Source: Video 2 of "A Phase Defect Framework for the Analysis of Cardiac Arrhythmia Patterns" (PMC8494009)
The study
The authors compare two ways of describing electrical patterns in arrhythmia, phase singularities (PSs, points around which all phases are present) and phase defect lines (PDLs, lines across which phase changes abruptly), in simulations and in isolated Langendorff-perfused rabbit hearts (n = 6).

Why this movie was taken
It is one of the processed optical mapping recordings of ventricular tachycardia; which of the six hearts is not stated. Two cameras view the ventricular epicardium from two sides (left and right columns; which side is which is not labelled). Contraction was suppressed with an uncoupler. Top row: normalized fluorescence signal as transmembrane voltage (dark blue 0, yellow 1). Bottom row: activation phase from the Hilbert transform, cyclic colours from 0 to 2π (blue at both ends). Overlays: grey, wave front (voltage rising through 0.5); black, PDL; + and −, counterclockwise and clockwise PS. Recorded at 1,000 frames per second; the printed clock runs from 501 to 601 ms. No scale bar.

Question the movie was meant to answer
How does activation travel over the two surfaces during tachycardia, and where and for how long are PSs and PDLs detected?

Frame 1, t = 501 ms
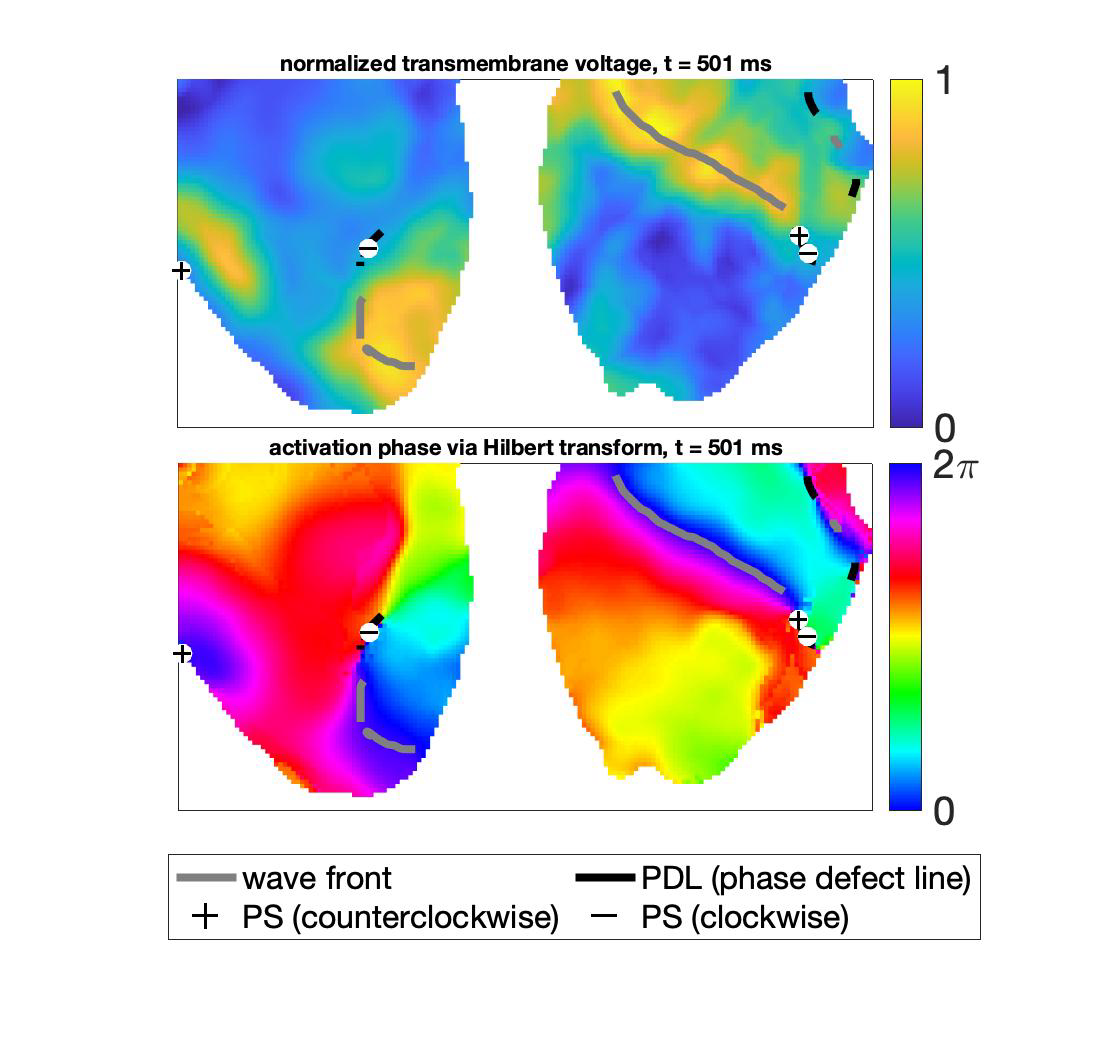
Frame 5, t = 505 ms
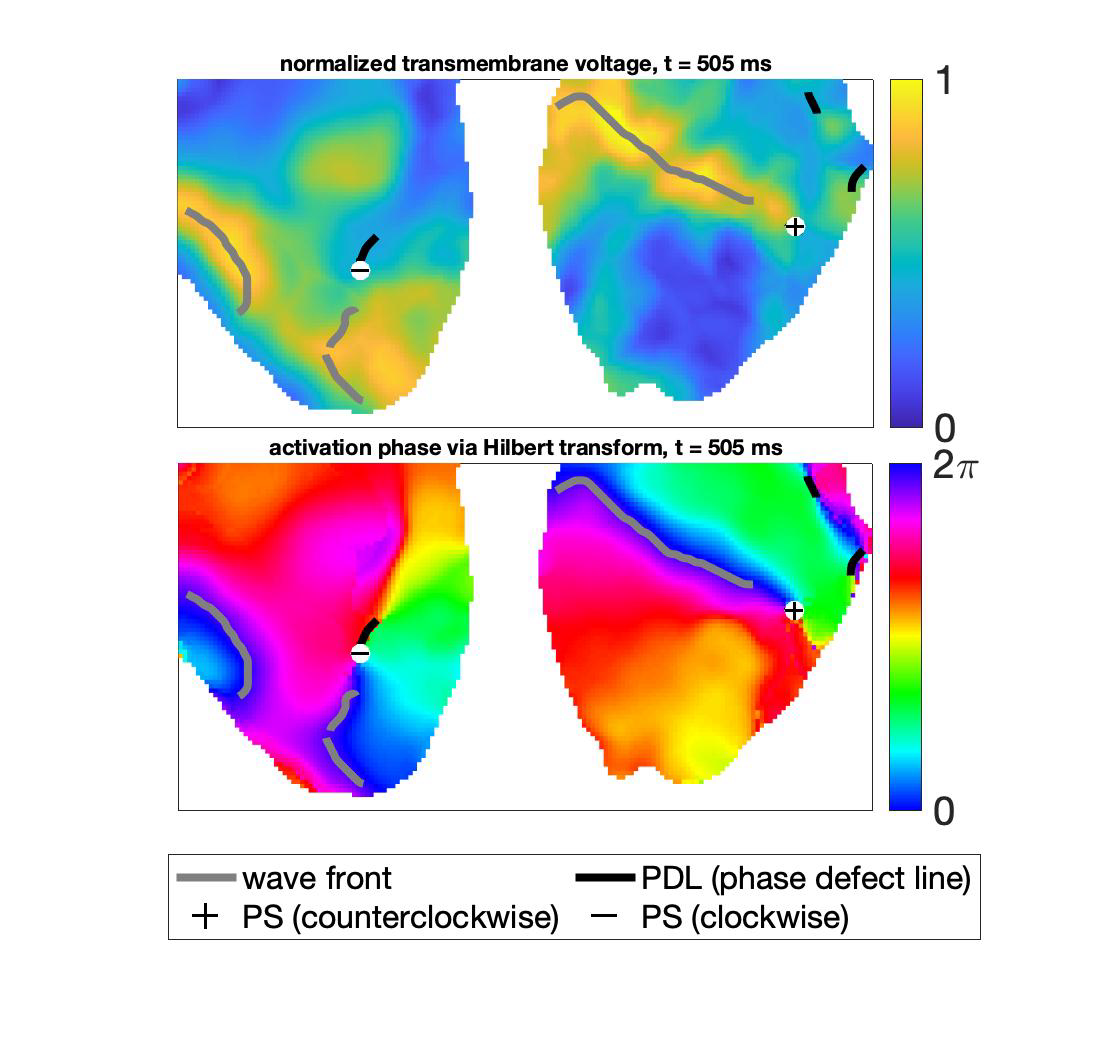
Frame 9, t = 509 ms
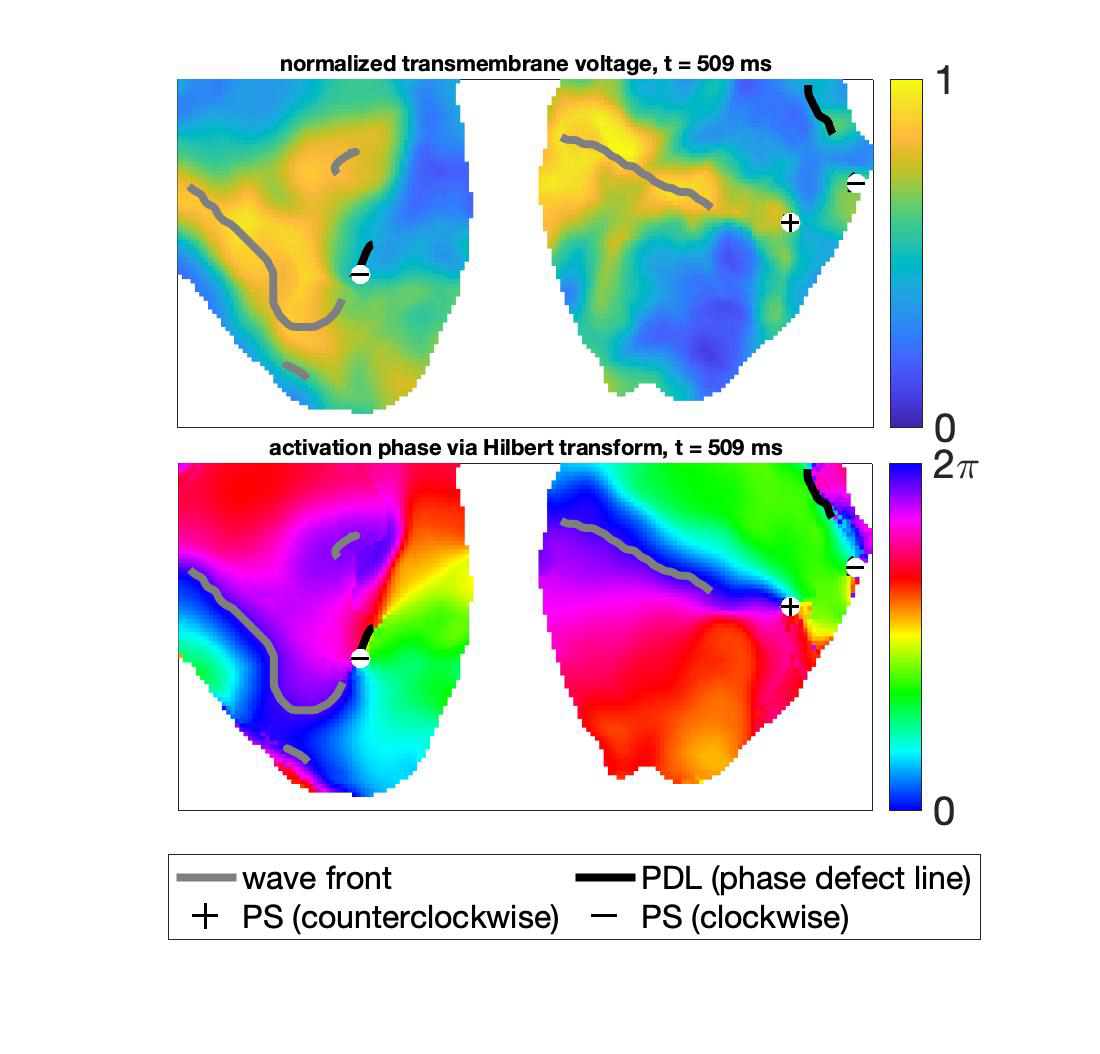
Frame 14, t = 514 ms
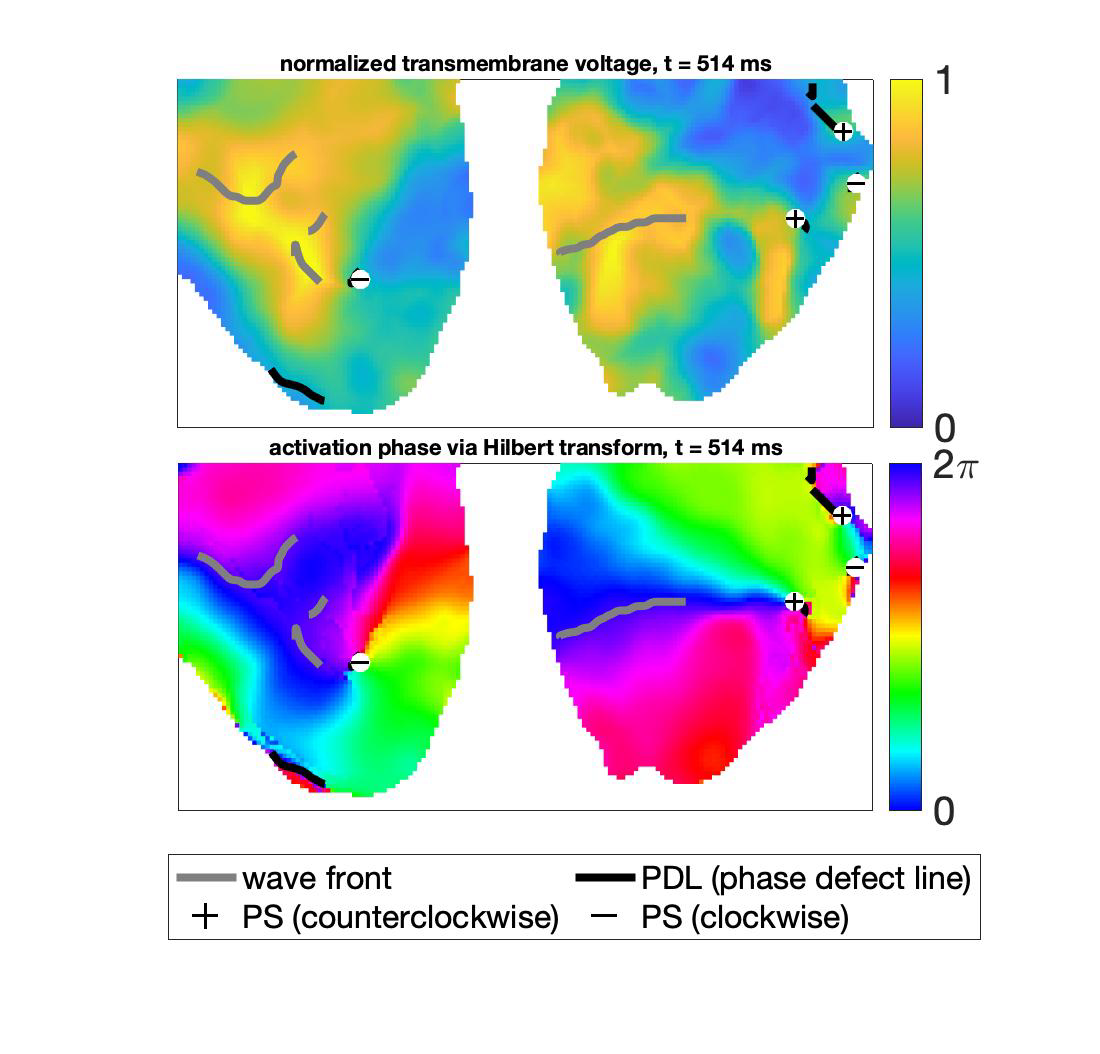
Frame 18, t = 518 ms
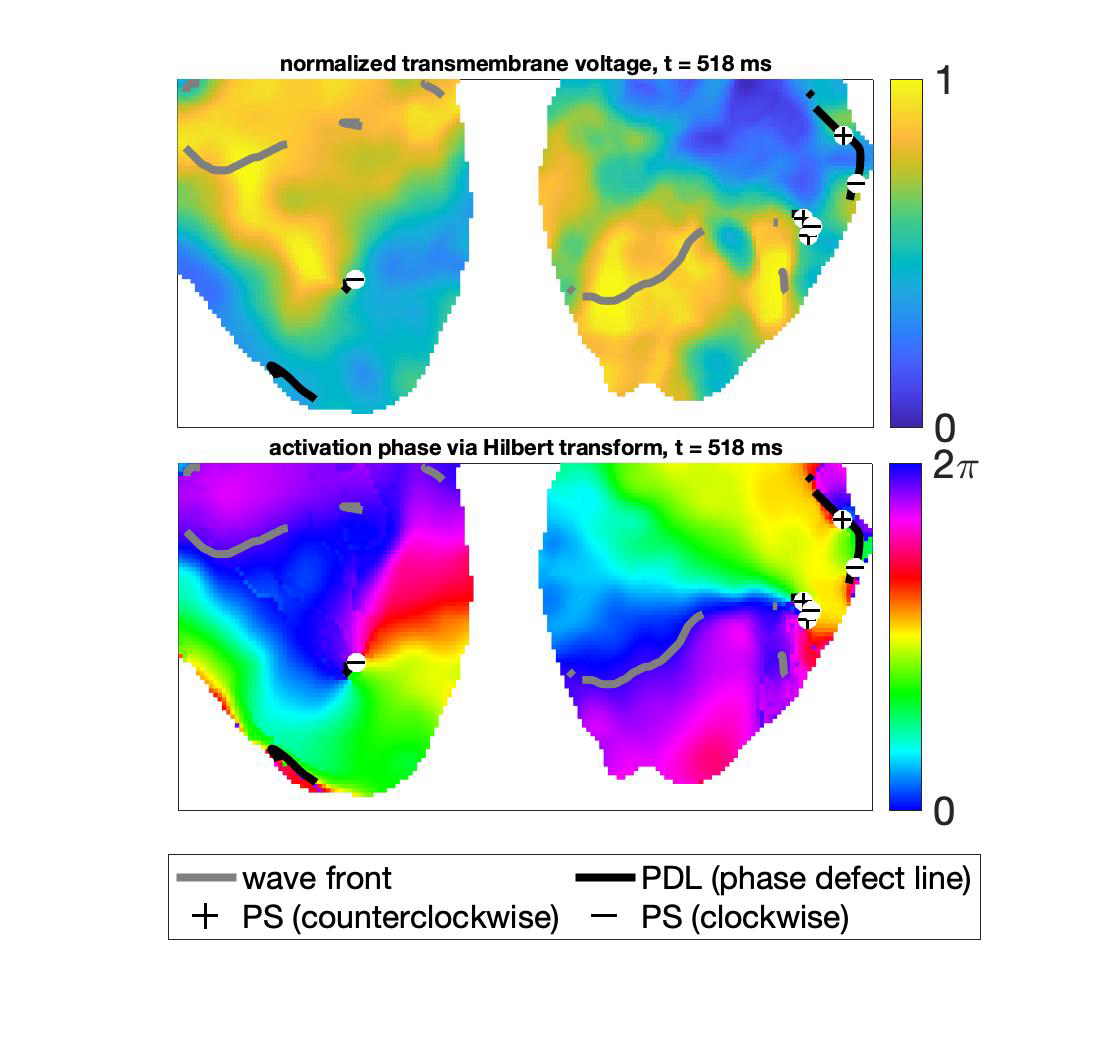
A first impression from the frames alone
A mid-basal island seems to run slower than the muscle around it, and may be doing so again when the movie ends. Seen: mid-basal cells pass mid-voltage at about 504 ms and next at about 562-565 ms, an interval near 60 ms. The far basal flank (about 512, 557, 599 ms) and the collisions (508, 553, 597 ms) keep close to 44 ms. By eye, the island's displayed phase is about mid-cycle near 541 ms and again near 601 ms, each about 37 ms after it fired, so its second cycle may be as slow as its first. Inference: this may be a domain with longer refractoriness or weak coupling, captured only on some beats (Wenckebach-like or rational-ratio locking), rather than one late beat. Known: tissue with long refractoriness can respond intermittently to a faster driver. The caveat is that only one complete island interval was recorded.

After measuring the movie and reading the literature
Basal heart muscle skips beats during fast tachycardia
In two of three recordings, probably from one rabbit heart, a large patch of muscle near the base of one surface fires only every 61 to 73 ms while most of the rest fires every 44 ms, because some waves stop at its edge; whether the patch is permanently slower to recover is not shown.

What cannot be tested comes first: each movie holds one complete interval of the slow muscle, without pacing or raw signals. A fixed ratio and the cause of late recovery therefore stay open.

The slow muscle itself is real. I decoded the displayed colours to voltage and phase. In Video 2 the mid-basal muscle fires at 503.5 and 564 ms, 61 ms apart and nearly independent of threshold. The right basal strip fires at 512, 557 and 600 ms, the apex at 540 and 583, and the right view has a median interval of 44 ms. It is not an island: it covers over a third of the left view and reaches the basal edge.

The skipped beat can be watched. Around 541-546 ms a wave rises through flank and apex and stops where the authors' software draws a phase defect line. Beyond it voltage goes on falling.

Video 1, with a 98% similar outline and so probably the same heart, repeats it: 73 ms against 44. Its left view resembles Video 2 shifted by about 60 ms. There the strip fires 36 ms after the domain, the domain gives only a shoulder, and it fires 72-73 ms after its previous beat. Video 2 ends at that same 36 ms coupling, so a second slow cycle is plausible but not seen. The slow areas share 94% of the Video 2 domain, where 61% is expected from area alone.

Late recovery explains the block best. In 4 of 4 clear block events the wave set out 26-44 ms after the domain fired. Scaling every beat to its own height, action potentials last 30 ms in the domain against 16-21 ms in other regions in Video 2, and 32 against 17-19 in Video 1.

Three measurements speak against a permanent slow region. In Video 3 the domain's duration, 25 ms, equals the strip's, and its interval is about 52 ms beside about 49. In Video 3 a strip wave at 42 ms was followed by domain firing, while one at 44 ms failed in Video 2. And slow cycles lengthen action potentials, so duration may follow from skipping. I therefore keep intermittent block, in 2 of 3 movies and probably one heart, and leave the regional property unproven.

The paper reports conduction block lines, excitation surfacing from depth and a nearly periodic sequence, but I found no regional rates or skipped beats in it. PMC4935945 simulates such block and calls it well known. This is one more example of a known kind.

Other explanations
1. Purely dynamic block: the re-entry happens to leave this area late, and long cycle and long action potential sustain one another; no lasting regional property. 40%; this is a version of the main explanation. For: Video 3 shows neither a long width nor a large slow area. Against: shared territory above area expectation in Videos 1 and 2 and a right border at x 102-110 in both.

2. Weak coupling or source-sink block at the border as sole cause: 15%. For: steep near-vertical border at the strip. Against: the strip-side wave is followed across the border within 7 ms at 557-564 (Video 2); width differs inside. No direct test available.

3. Domain fired mainly from depth on its own schedule: 12% as sole cause. For: it lights first as an isolated spot at 501-505 ms (Video 2) and about 578 ms (Video 1), where it precedes the strip (585 ms); the paper describes surfacing excitation. Against: firing at 560-570 ms in Video 2 enters from the strip side.

4. Artefact: under 5%. Voltage and phase agree, timing is nearly threshold-independent, and the same measurement finds 44 ms beats beside it. Video 1's small shoulder at 546 ms could be a weak response, blur or depth signal.

5. Stable 3:2 or 4:3 locking (a sub-claim): untested, 10-15%. 61 + 73 = 134 ms is three 44.6 ms cycles but joins two recordings.

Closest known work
Nearest opened: PMC4935945. Simulated rotor faster than the refractory period of a heterogeneity; every second wave is blocked there, called a well known Wenckebach block phenomenon. Same: fast source, intermittent response of a late-recovering area. Differs: model, 2:1, growing block region. Left as new here: one more observed example in optical data, with intervals, territory and block line measured.

PMC8494009 (opened): source paper; block lines and near-periodic sequence, no regional skipping.

PMC3652087 (opened): rabbit model; says action potential heterogeneity is almost abolished at fast rates, and matters little in sustained arrhythmia. Videos 1 and 2 show a large difference at fast rate, Video 3 does not, so this is not a contradiction.

PMC6215772 (opened) and PMC6536150 (opened): nothing on ratios in the passages searched.

From memory only, not found by search and not tested: Zaitsev 2000, Chen 2000, Samie 2001, on frequency domains with intermittent conduction at their borders in fibrillating ventricles.

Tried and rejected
- Small missed activation at 548 ms in the Video 2 island: not found (slope only -23.6 to -20.4 thousandths per ms); a shoulder is found in Video 1.
- Isolated island: rejected.
- Clean refractory threshold between 44 and 53 ms, claimed in my first draft: withdrawn, because of the 42 ms case in Video 3.
- Long width as a fixed regional property in all movies: rejected by Video 3.
- Video 1 as literal continuation of Video 2: not accepted; both clocks read 501-601 ms.
- Driver phase at domain firing as proof of 3:2: phases did not repeat neatly, and the best right-view match has a competing shift.
- A check returned nothing and was rerun as 17 and 18.

